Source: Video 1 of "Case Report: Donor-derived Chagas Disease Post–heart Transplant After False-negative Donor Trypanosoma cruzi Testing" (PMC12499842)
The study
The authors describe a man in his 60s who received a heart transplant and was on immunosuppression (tacrolimus, mycophenolic acid, prednisone). About 25 weeks later he was admitted with fever, a skin rash, low blood counts and signs of heart injury, and the team searched for the cause, including infection.

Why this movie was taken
It is part of the examination of the patient's peripheral blood; the text cites it with the blood smear of day 178 after transplant. The file has no caption. It is a single-panel light microscopy view with no fluorescent marker; it looks like unstained blood in liquid, but the paper does not describe the preparation (the smear stills in the paper are Wright-Giemsa stained). The file has 452 frames of 652 by 652 pixels. Magnification, frame interval and playback speed are not given, and there is no scale bar or clock in the frames shown. Whether the camera or stage was moved is not stated.

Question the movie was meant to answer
What is present in the patient's blood besides blood cells, if anything, and does it move by itself, and how?

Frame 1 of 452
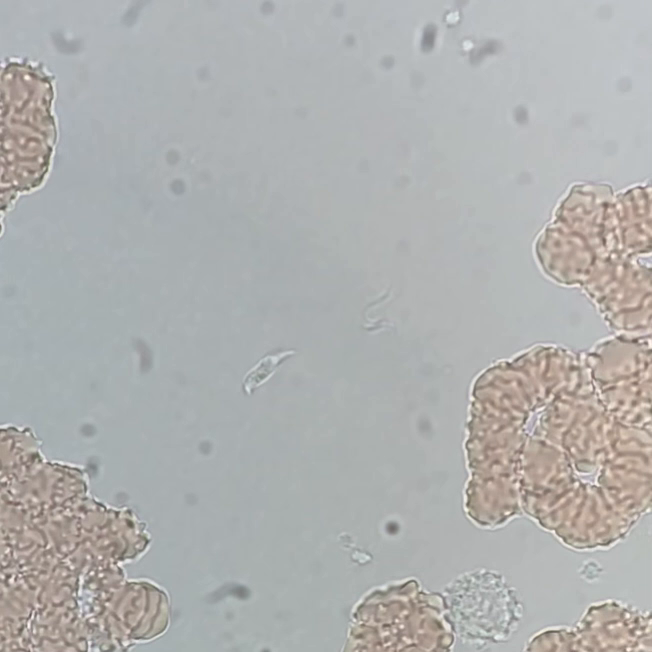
This is the patient's blood, apparently unstained, so haemoglobin and refraction supply the contrast. The red cells have stacked face to face into rouleaux, seen as ridged, curving columns packed into clumps. Stationary blood can do this, and fibrinogen and immunoglobulins, which rise in inflammation, promote it. Clear plasma separates the clumps. The pale, granular round cell beside the lower clump is probably a leukocyte, perhaps a granulocyte, and the small refractile clusters are probably platelets.

Two bodies in the plasma fit none of these. One is a slender, colourless spindle with pointed ends and internal granules, about as long as a rouleau is wide, so roughly a red-cell diameter or slightly more. The other is a faint, S-shaped filament with doubled contours, as if out of focus or moving during exposure. Together they suggest a flagellated protozoan; *Trypanosoma cruzi* trypomastigotes are my leading guess, since immunosuppression can let this parasite multiply and it invades heart muscle. A deformed cell or fibrous debris remains possible, and I cannot resolve a flagellum, undulating membrane or kinetoplast.

Red cells cannot swim, so the movie tests whether these bodies bend and travel on their own, rather than drift or jiggle passively. A single frame cannot show that.

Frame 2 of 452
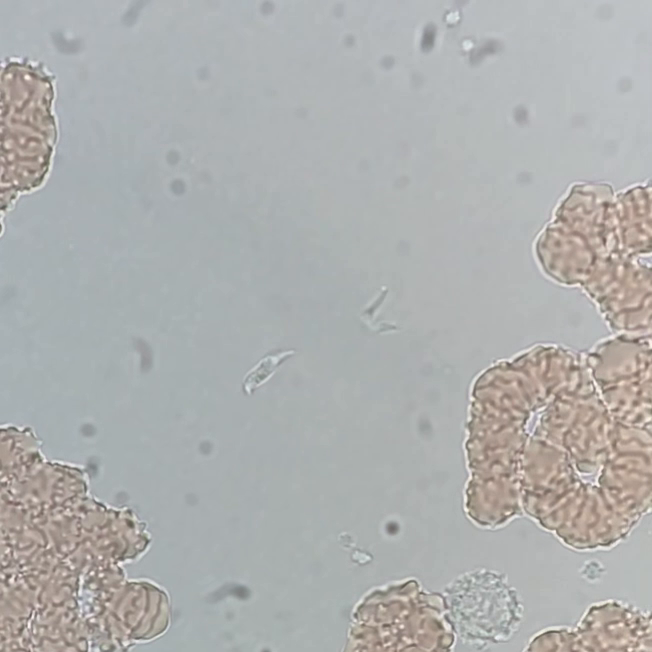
The slender body in the plasma appears to be bending under its own power. Between consecutive frames it has gone from a loose S to a sharper V, with a straighter upper arm and a pointed lower arm, yet it has stayed in the same place. The red-cell clumps, leukocyte, platelets and nearby spindle all hold still, so flow or stage movement cannot explain the change. Thermal jiggling would hardly fold a cell-sized body this much in one step, so the doubled outline in the first frame was probably motion blur.

In trypanosomes, dynein slides the microtubules of a flagellum attached along the cell, and its waves bend the whole body. That is probably happening here, though I still cannot see a flagellum or undulating membrane. Two shapes show writhing, not yet a regular beat or travel.

The spindle shows no bending. It may be an inactive or stuck parasite, or something else entirely.

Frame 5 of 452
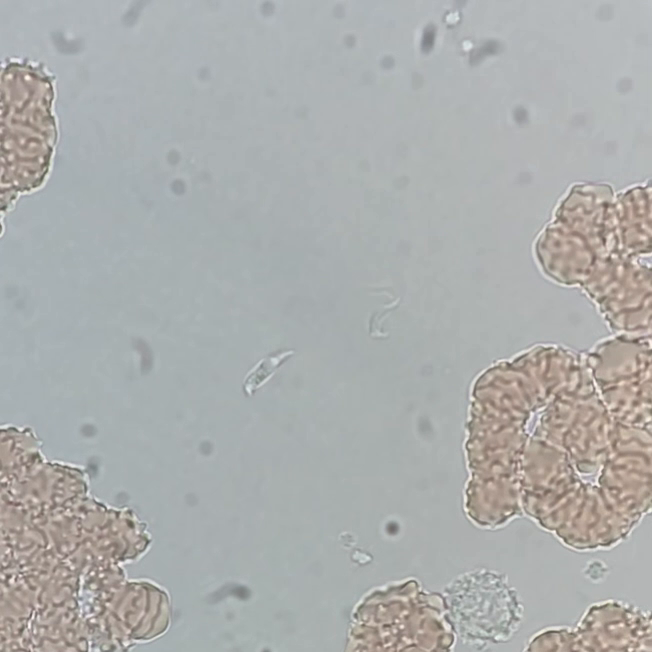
The slender body keeps bending actively, reshaping itself with every frame: the open V tightens into a compact hook, and by now it has unfolded into a loose S, much like its first shape. Such rapid folding and reopening strengthens the case for internally driven bending. It still writhes within about its own length, so I see no net travel, and the sequence is too short to establish a regular beat.

A faint, thin, curved thread now appears near the upper end, and a similar trace accompanied the hook. This is probably the free tip of a flagellum, which in trypomastigotes extends beyond the anterior end, although motion blur or a lingering image of an earlier position could mimic it. If it is real, the upper end is the front. Waves along an attached flagellum would bend the body in this way.

The spindle keeps its shape and place, as do the red-cell clumps, so surrounding flow is not folding the moving body.

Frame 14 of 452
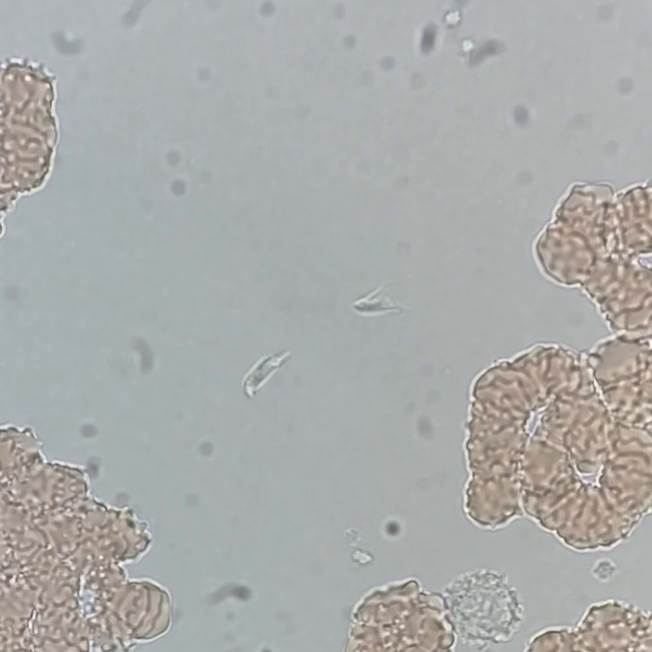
The slender body keeps folding and reopening, and its long axis has now turned. Its loose S first bends into a hook, with a thin upper arm swung sideways over a thicker, denser lower part. The hook holds for a few frames while a fine thread at the end of the thin arm straightens, then curls like the tip of a whip. The body then comes to lie roughly crosswise as a narrow V, with its blunter, denser part at the closed end and thin tips at the open end. Bending that reorients the cell fits flagellar waves working against a flexible, microtubule-supported body, as in trypanosomes.

The curling thread strengthens the reading that the upper arm is the front of the cell, with a free flagellum, and the dense part its rear. In the final V the two arms lie close together, so I cannot tell which tip is which.

The body shifts by only a fraction of its length, which is not yet evidence of swimming. The spindle shows no clear bending, and the red-cell clumps stay fixed.

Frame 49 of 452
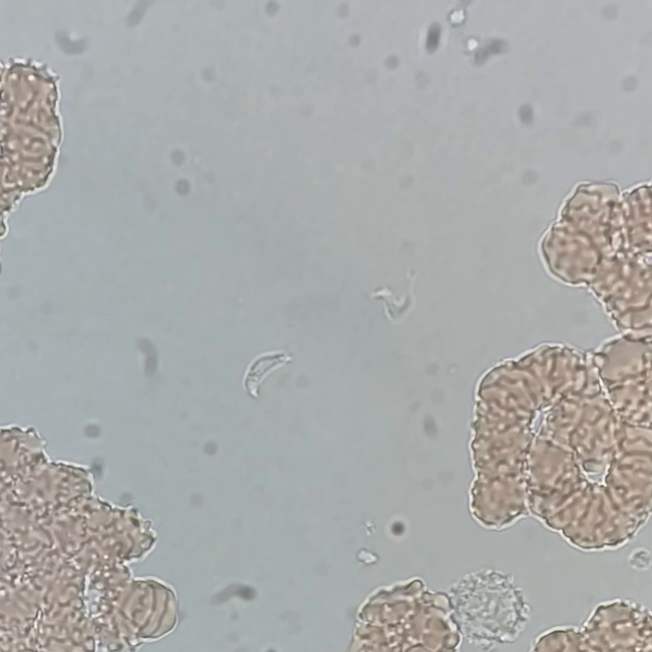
The motile body now carries several bends at once, as expected if flagellar waves run along a flexible cell. It goes from the narrow V to a zigzag, curls almost into a loop and holds there for a few frames, then opens into an arch and an S before kinking again. A thin, curved thread repeatedly extends from the side facing the large rouleaux, while the thicker part lies opposite. This strengthens the case for a free flagellum at the front of a trypomastigote.

The waves seem to run both ways. After the loop opens, a bend beside the body probably moves outward and flattens near the thin end; a few frames later a fresh bend enters at the thin tip and travels clearly toward the dense end. Trypanosomatid flagella are known to do both, beating tip to base for forward swimming and base to tip when reorienting (PMC6737910).

The beating yields little travel: the whole field, red-cell clumps included, shifts slightly together, and beyond that the parasite-like cell moves only a fraction of its length.

The spindle ends as a clear crescent with a concave side, where it had been nearly straight. It may be bending slowly, which would correct my view of it as inert, or simply rolling to show a curved profile. Either way, its crescent shape makes a second, sluggish trypomastigote more plausible.

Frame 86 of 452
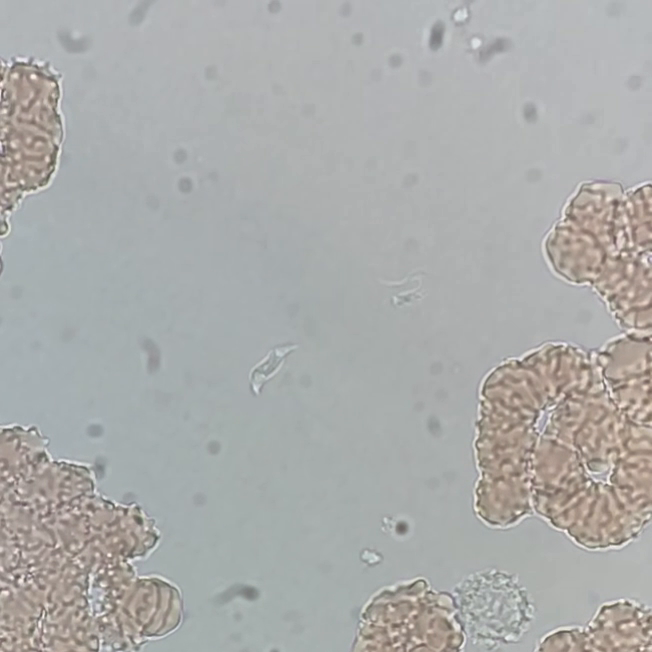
The second slender cell now looks alive too. Its crescent, with both ends curved to the same side, gives way over about a dozen frames to a sinuous spindle whose ends curve in opposite directions, and a thin, drawn-out tip appears at the end nearer its partner. It then largely holds that shape. My earlier alternative, a simple crescent rolling over, would not readily produce this S, although a rigid, twisted body could. Slow active bending is now more likely, so these are probably two trypomastigotes differing in vigour; the tip may be a flagellum.

The livelier cell passes through an open W, an S, a loop, an arch and a bracket-like fold. In the S and loop phase a deep bend forms beside its dense end and moves out toward the thin end, so the wave is probably running base to tip. In *T. cruzi* epimastigotes, the insect-stage form, such reversed beats interrupt the tip-to-base beats that drive swimming (PMC7522242), which would fit writhing without progress. It finishes folded on itself, a thin, wavy arm lying over the denser body.

Relative to the slightly shifting red-cell clumps, neither parasite-like cell travels far: the livelier one gains about a sixth of a body length. Its reversed beat may give no sustained thrust, or the cell may be partly stuck to the glass.

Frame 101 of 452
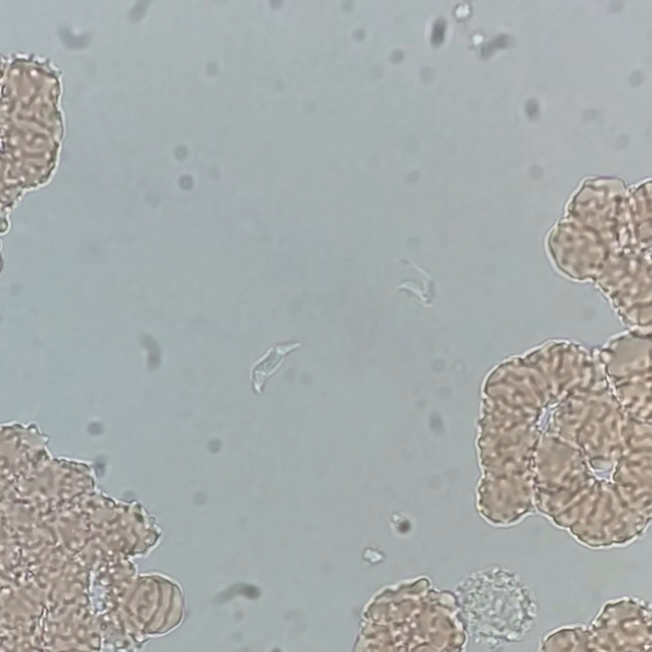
The livelier parasite stays folded for a while, then springs open, so its bending is stop-and-go rather than a steady beat. It holds a U for several frames, its closed side toward the red-cell clumps and a thin, wavy arm lying over a thicker one; during the hold the tip of the thin arm is slowly drawn back along the body. The U then tilts and closes almost into a ring, and within about two frames opens into a sharp hook with a fine thread extending outward.

The thin arm is probably the anterior end and flagellum curled back along the body. The thread now points away from the large rouleaux, but the dense end still lies on the side toward the partner cell, so the flagellum has folded back over the cell rather than the whole cell having turned. In other trypanosomes, changes in flagellar wave direction make cells tumble; a pause between strokes could mark such a change here.

The cell moves about a fifth of a body length, too little to call swimming. The second cell keeps its S shape and moves only with the field, so nothing new supports its slow bending.

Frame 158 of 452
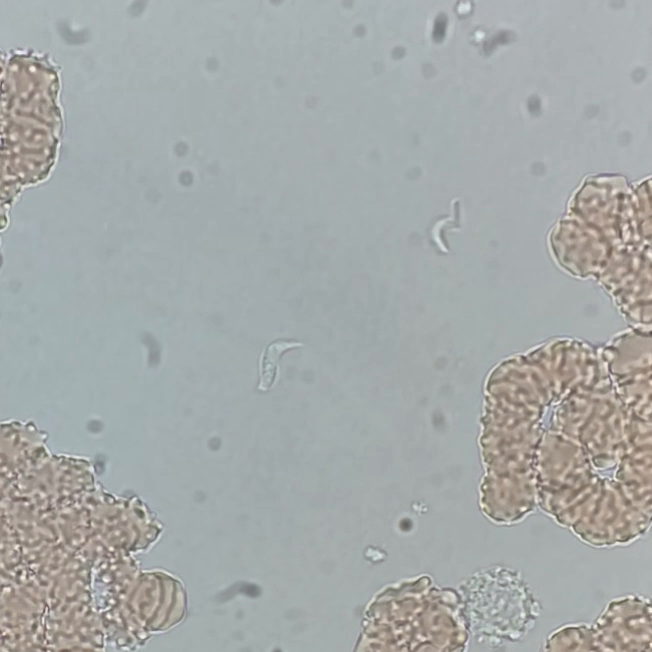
The livelier parasite now gains ground: after a last reversed stroke its flagellar wave changes direction, and the cell moves about one body length away from its partner and the large rouleaux. At first a deep bend beside the dense end travels outward and straightens off the thin tip, leaving an arch that holds for several frames without advancing. A new bend then enters at the thin tip and runs toward the dense end, and similar bends keep following it. From then on a zigzag, a two-armed shape and a straight arm recur roughly every dozen frames, so the cell is now beating fairly regularly, and it progresses about three times faster than before.

The thin end leads and the dense end trails for most of this run, as expected if tip-to-base waves let the flagellum pull the cell forward; *T. cruzi* epimastigotes swim this way (PMC7522242). This argues against my suggestion that it was stuck to the glass. Plasma flow is not absent: a tiny free cluster, probably platelets, drifts about a third of a body length toward the large rouleaux. That is less than half the parasite's travel and at an angle to it, so flow alone is a poor explanation.

The second cell stays in place but changes from an S to a hook, its thin end bent across a broader, granular body with a blunt opposite end. It then keeps this shape. Slow bending again seems likely, although rolling of a twisted cell could contribute.

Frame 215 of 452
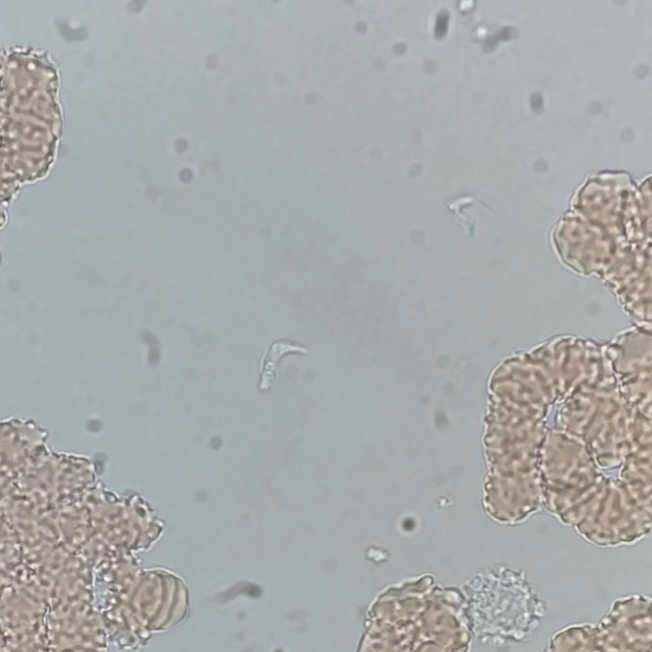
The livelier parasite keeps beating but makes less headway, so its earlier advance looks like a short run followed by more writhing. It goes from a hook to a C, then an arch, curls nearly into a ring, narrows to a two-armed fold and reopens as a bent V, shifting only about half its length. The arch and the two-armed fold each persist for about eight frames, so the beat is again broken by pauses. A small free cluster, probably platelets, drifts nearly as far in much the same direction while the clumps barely move, so local flow could explain much of this shift and may have helped the earlier advance.

The arch gives one of the clearest views yet of a long, fine thread continuing from one end, with the denser body behind it. A similar thread reappears in the final V. This supports a free anterior flagellum; its curling back probably forms the closed folds. Alternating runs and tumbles are known in *T. brucei* and in cultured *T. cruzi* epimastigotes (PMC4636178).

The second cell holds its hook, so its activity, if real, is intermittent.

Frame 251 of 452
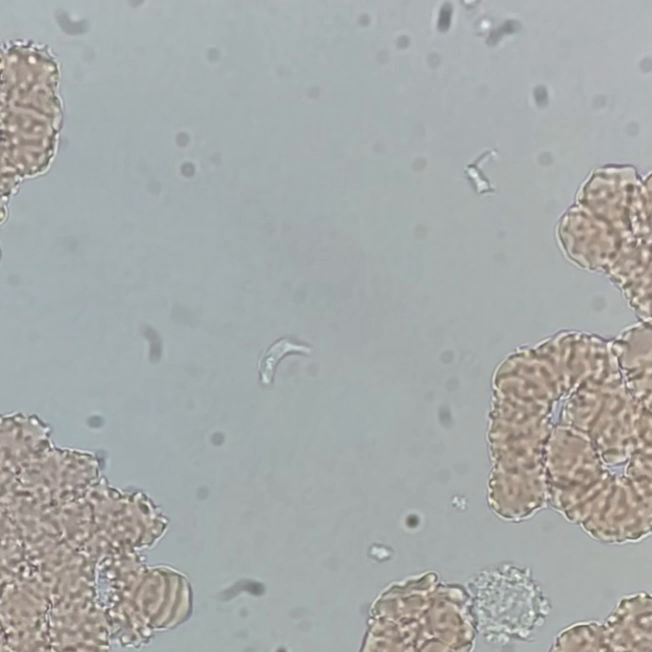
The livelier parasite makes another short run, and this time flow is a poor explanation. It moves about half a body length farther from its partner, while the tiny drifting platelet cluster covers only about a fifth of a body length and in a different direction, and the red-cell clumps share only a small common shift. Self-propulsion is therefore the better reading here, which also makes it more likely for the earlier advance.

Progress is uneven. The cell curls almost into a ring, stretches out, then refolds into a two-armed shape with little headway; most of the travel comes in roughly the last dozen frames. During that stretch a bend forms near the thin tip and slides down to the dense end in about six frames, again a tip-to-base wave. Both when stretched and in the final Z, the thicker body trails and a thin thread points along the direction of travel. This fits a flagellum at the front pulling the cell, with folding phases probably interrupting thrust.

The second cell stays put, but its angular hook relaxes into a smoother crescent with a narrower trailing arm. Slow bending or a slight roll could do this.

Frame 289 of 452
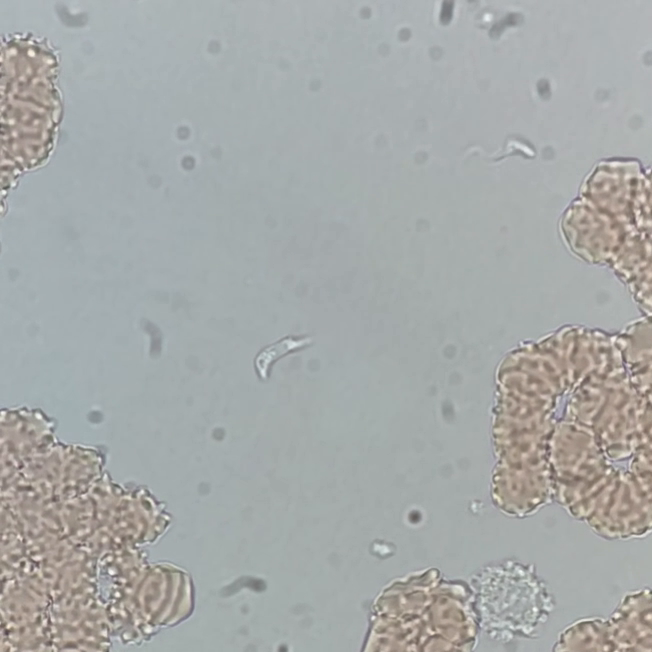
The livelier parasite reverses its orientation, which is turning more than swimming. At first its fine thread reaches toward the nearest red-cell clump. The cell then folds into two arms, closes almost into a ring, and reopens within about a dozen frames with the thread pointing back toward its partner. The extended thread is gently wavy and continuous with a shorter, denser body, the best evidence so far for a free flagellum. As it extends, its bend shifts from near the tip toward the body, so the wave probably still runs tip to base in the new orientation.

The dense body ends about half a body length nearer the clump, more than the small shared field shift. Much of this could be unfolding, and here the thick end lies ahead, so this interval does not support flagellum-first pulling.

The second cell holds its crescent, then changes over about fifteen frames: the bend that lay near its thin end moves along the body to its broad end, and the arm in between straightens. The clumps do not change with it. A bend travelling along a cell favours intermittent active bending, perhaps a slow flagellar wave, though a brief roll remains possible.

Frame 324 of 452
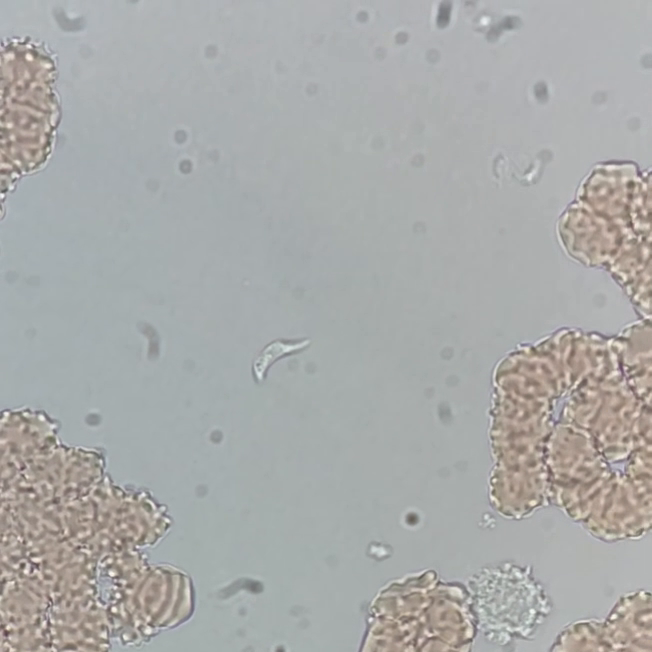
The livelier parasite goes on folding and reopening and even loses a little ground, so this interval looks like another turning phase. Its extended thread is drawn in as the cell bends into a hook and then a V, both open toward the side where the thread had pointed. The cell closes nearly into a ring, stays tightly curled for several frames, then opens wide, with a thin arc on that same side and the denser body opposite. The reversed orientation therefore seems to have lasted. The arc is probably the free flagellum, although its link to the body is too faint to trace.

Within about fifteen frames of pulling in its thread, the cell slips roughly a third of a body length back from its earlier heading, then recovers part of that. A tiny cluster, probably platelets, meanwhile keeps drifting onward beside the large rouleaux, so passive flow would not readily stall or turn back the parasite alone. Losing ground while the flagellum is reversed fits flagellum-first propulsion, although refolding also shifts the cell's centre.

The second cell stays put, its angular bend smoothing into a crescent with a cleaner, tapered arm. This change is small enough for a slight roll or focus shift to explain, so it adds little evidence of activity.

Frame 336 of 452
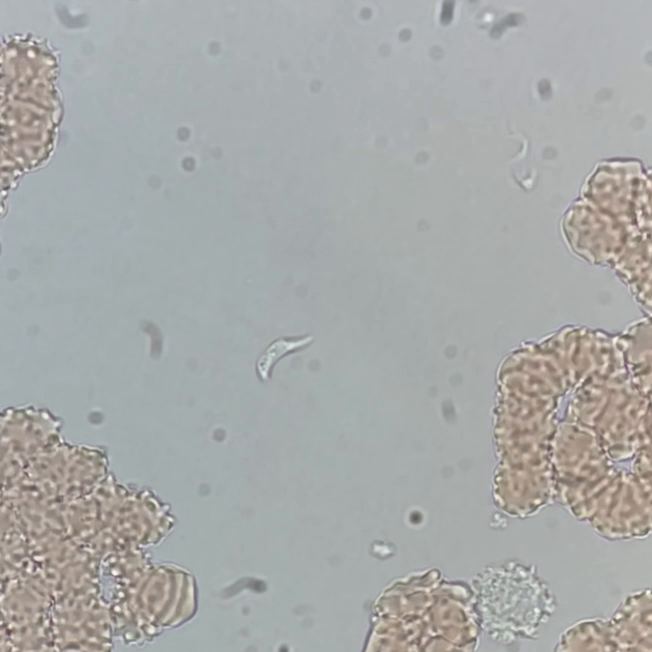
The livelier parasite comes out of its open fold and turns again without swimming anywhere. The wide fold first narrows. The cell then stretches out over a few frames, with a long, fine thread running from the denser body and pointing away from the nearest red-cell clump. Thread and body now look continuous, so the faint arc I could not link to the cell last time was very probably its free flagellum.

The cell next kinks into an L, closes to a narrow hook, and reopens as a sinuous shape, its thin end swung away from the large rouleaux and its bright, thicker end hooked at the opposite side. After the small field shift is discounted, its position is almost unchanged. Successive bends are probably turning the cell rather than producing sustained thrust, although wave direction remains unreadable.

The second cell keeps its crescent and moves only with the field, so its earlier shape changes, if active, have paused.

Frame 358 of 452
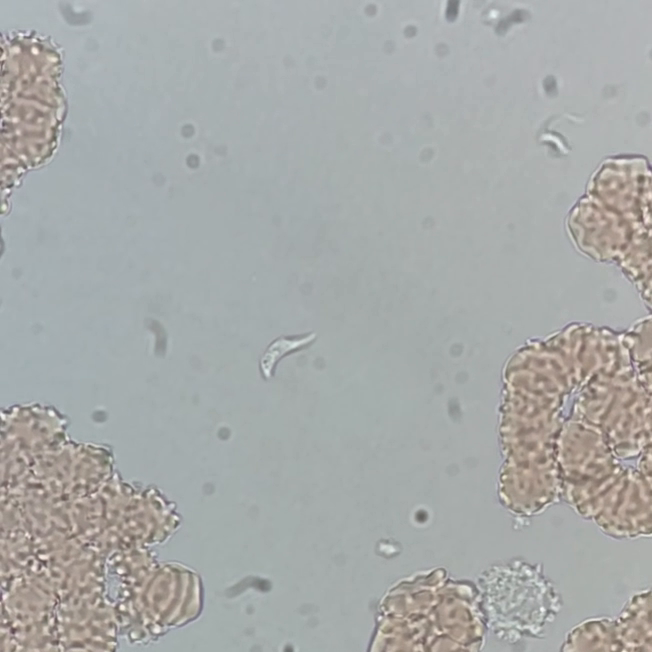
The livelier parasite leaves its turning phase and makes its fastest run so far, more than half a body length past the nearest red-cell clump and away from its partner. A tiny cluster beneath the large rouleaux slips about a fifth of a body length in the same frames and in a different direction, so self-propulsion remains the better explanation. The small round bodies near the parasite share only the field shift, but they may be stuck to the glass and cannot rule out flow.

Travel is mixed with continued bending: the cell curls into a hook, opens into a zigzag, tightens to a C, kinks again, spreads into a rounded S, then ends with a dense, curved body and a fine thread arching ahead of it. Bends enter at the thin end and run toward the dense end throughout, and the thin end lies on the leading side, so this run fits flagellum-first swimming by tip-to-base waves. Repeated folding probably wastes much of the thrust.

The second cell keeps its crescent and moves only with the field, so it still shows no swimming.

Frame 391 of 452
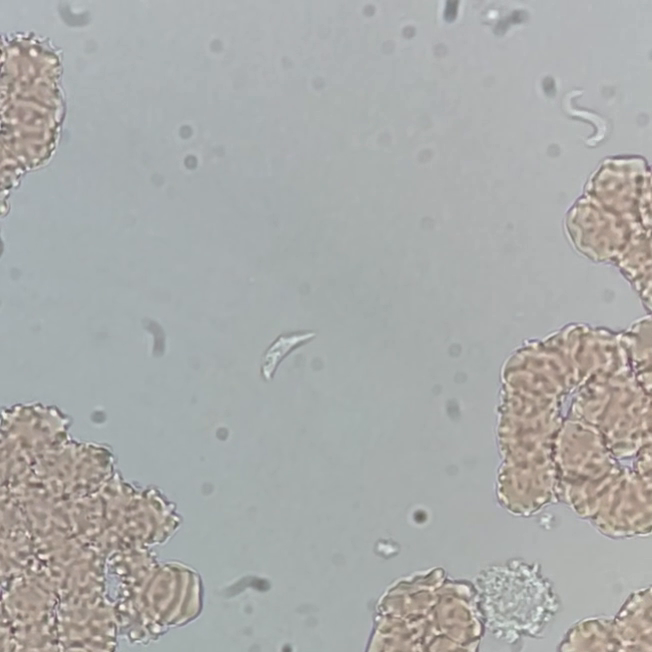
The livelier parasite keeps writhing and edges about half a body length farther from its partner. It passes through a zigzag, a hook with a fine thread, a sharply kinked multi-armed shape and finally a smooth S. The hook and the multi-armed shape change only slowly for several frames, so the beat is again broken by pauses.

The thin end swings from side to side as the cell bends: it first arches toward the side the cell moves to, and by the end lies across the direction of travel, opposite the denser end, which stays nearer the closest red-cell clump. Neither end is plainly in front in that last S, so it does not show which end pulls, but a swing of the flagellum explains it better than a turn of the whole cell.

The tiny cluster beneath the large rouleaux drifts about a third of a body length in a similar direction. The small round bodies near the parasite move only with the field but are probably stuck, so local flow could account for a good part of this advance.

The second cell's crescent becomes slightly slimmer and straighter, which a small roll could explain.

